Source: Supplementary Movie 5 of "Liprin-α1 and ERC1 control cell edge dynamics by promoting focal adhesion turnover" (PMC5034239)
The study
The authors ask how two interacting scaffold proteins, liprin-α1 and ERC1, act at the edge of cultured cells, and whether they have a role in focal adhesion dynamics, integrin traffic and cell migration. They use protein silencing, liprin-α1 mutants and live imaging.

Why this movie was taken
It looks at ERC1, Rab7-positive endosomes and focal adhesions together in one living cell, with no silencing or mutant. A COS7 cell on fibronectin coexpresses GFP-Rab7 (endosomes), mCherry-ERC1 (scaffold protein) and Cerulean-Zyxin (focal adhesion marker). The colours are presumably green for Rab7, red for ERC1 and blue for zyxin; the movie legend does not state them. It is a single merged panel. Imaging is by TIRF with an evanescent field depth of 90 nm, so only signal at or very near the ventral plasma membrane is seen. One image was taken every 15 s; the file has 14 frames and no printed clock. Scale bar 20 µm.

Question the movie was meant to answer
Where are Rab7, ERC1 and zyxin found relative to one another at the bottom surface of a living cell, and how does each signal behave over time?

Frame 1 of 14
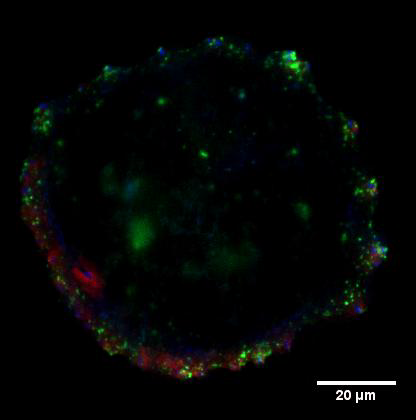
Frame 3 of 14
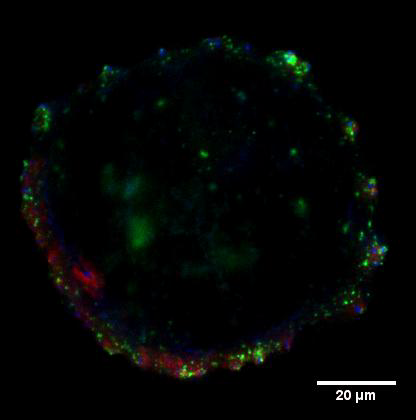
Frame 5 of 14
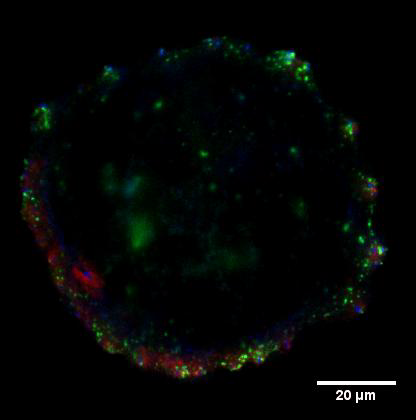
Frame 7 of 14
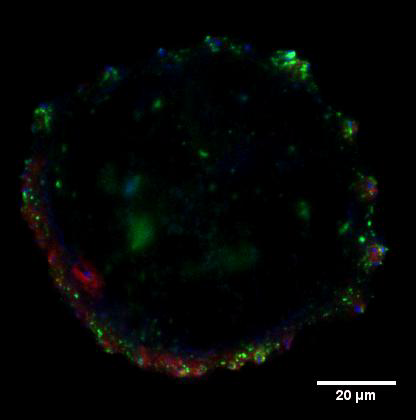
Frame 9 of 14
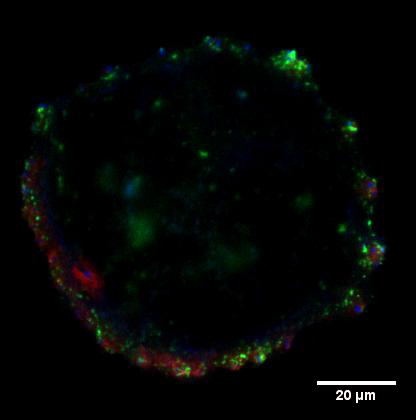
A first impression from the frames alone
The strongest ERC1 collar remains almost free of Rab7. Seen: ERC1 surrounds one inner zyxin spot throughout, yet Rab7 puncta remain in the neighbouring arc and do not fill the collar. If ERC1 alone captured Rab7 endosomes, this should be a prime site. Inference: capture may need an edge position, a partner such as liprin-α1, or microtubule access. Dense scaffold might even keep endosomes out, or the adhesion may be of a different age or type.

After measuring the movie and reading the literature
Inner scaffold ring holds few endosomes
In one cell, one dense ring of the scaffold protein ERC1 set back from the edge holds almost no Rab7 endosomes, but about half of the ERC1-poor patches at the same distance from the edge hold as few, so there is no clear sign that the ring repels them.

ERC1 builds stable platforms around focal adhesions, and Rab7 endosomes move in the same rim. The first reader saw one ERC1 collar, set inside the arc around an inner zyxin spot, almost free of Rab7, and asked whether capture needs the edge or a partner, or whether dense scaffold keeps endosomes out. The deciding tests (a second inner collar, more cells, liprin-α1 or microtubule channels) cannot be run: Movie 6 shows only the edge, Movie 7 lacks ERC1, and no other inner site in this cell is as ERC1-dense.

The collar is real: 14 of 14 frames, constant ERC1, about 8.4 µm from the edge. Puncta fill 0.35% of its pixel-frames against 35% of ERC1-dense pixels within 4 µm of the edge. It is not the brightest site by peak, and not strictly empty: 4 of 14 frames hold a punctum, mostly at its border, and the brighter Rab7 panel of Fig. 7a shows a dim one on it (approximate alignment). Dim endosomes may be lost in the movie.

Distance from the edge explains much of this. Rab7 falls steeply inward, and of 54 overlapping ERC1-poor patches at similar depth, 40 have as little or less green and 29 as few or fewer puncta. The collar is thus a middling inner patch, which argues against exclusion, as does Rab7-rich ERC1 at the edge and in Movie 6 (44 of 44 frames upper, 35 of 44 lower).

Several measurements go the other way. The neighbouring sector has more green in 4 of 4 depth bins. All six patches on one flank exceed the collar, while three of four on the other do not. Pooled depth-matched pixels hold 2.5-3.4 times more puncta, and moderate-ERC1 pixels at that depth hold about twelve times more. A local deficit is possible, and I lower position as the main cause to about 0.65.

What is seen is only that one dense ERC1 collar in one cell held few Rab7 endosomes for 14 frames. Cause is untested. Capture by ERC1 was not a firm expectation: silencing ERC1 raises Rab7 around peripheral, not central, adhesions, and ELKS/ERC1 binds Rab6 specifically.

The source paper is the nearest known work; it shows the collar in Fig. 7a without discussing it in the passages read. ERC1-containing patches around adhesions are established. The edge-gated reading stays open at about 0.15.

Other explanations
1. Dense scaffold excludes Rab7 endosomes. For: high ERC1 with low Rab7; more Rab7 in the local flank and in moderate-ERC1 pixels at the same depth; ERC1 silencing raises Rab7 around peripheral adhesions. Against: 29 of 54 ERC1-poor patches have as few puncta; ERC1-dense pixels within 4 µm of the edge are Rab7-rich (52.5, against 8.8 in ERC1-poor pixels within 3 µm); in Movie 6 Rab7 is higher on the platform than in its ring in 44 of 44 frames (upper) and 35 of 44 (lower, 9 against). About 0.08. 
2. Edge-gated: a partner, microtubule access or adhesion age is missing. For: ERC1 and Rab7 go together at the edge, and moderate ERC1 at the same depth goes with more Rab7, but the collar does not. Against: n = 1, confounded with depth, none of these factors imaged. About 0.17 as the main cause. 
3. Display or compression hides dim endosomes. For: 28% of collar green values are clipped to 0; Fig. 7a shows dim puncta there. Against: bright puncta would survive. About 0.10 as the main cause; probably contributes. 
4. Endosomes sit above the 90 nm field: not testable.

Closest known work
NEAREST: PMC5034239 (source, opened): same cell; stable ERC1 platforms, mobile Rab7, and an ERC1 effect on Rab7 limited to peripheral adhesions. Left as new: only a count that one inner ERC1 collar holds few Rab7 puncta, with a depth control; the passages read make no inner-against-edge platform comparison. 
PMC4995097 (opened, passages): LL5β, liprin and ELKS/ERC1 patches cluster around focal adhesions and can be stable for tens of minutes; Rab7 not found in the passages returned. 
PMC6605799 (opened, passages): ELKS enriched near focal adhesions at RAB6 secretion hotspots; different Rab. 
PMC10267580 (opened, passages): ELKS binds Rab6 specifically rather than other Rabs, and ELKS1 condensates collect Rab6 vesicles; fits lack of Rab7 capture but did not test Rab7 in the passages returned. 
PMC6753080 (opened, passages): ERC1 condensates recruit liprin-α1, LL5 and GIT and exclude several adhesion proteins; no Rab7 in the passages returned. 
PMC5458201 (not opened; abstract opening only): Rab7 in peripheral adhesion turnover.

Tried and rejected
Compression hiding bright puncta: rejected by added synthetic puncta; the original encoding was not tested. Threshold choice: no effect. Red-to-green spill: within-collar correlation 0.06. 
Kept as measurements against or beside the reading: ERC1-Rab7 rank correlation at fixed depth is positive (0.59-0.87 with or without the collar), so the collar departs from a trend that depth alone does not explain; both channels share clipped zeros and compression, so I did not treat it as recruitment. Within edge platforms of Movie 5 the correlation is inconsistent (0.37, -0.09, 0.04, 0.51). In Movie 6 Rab7 on the upper platform rises late (green 41 to 67, first against last 11 frames); not pursued.

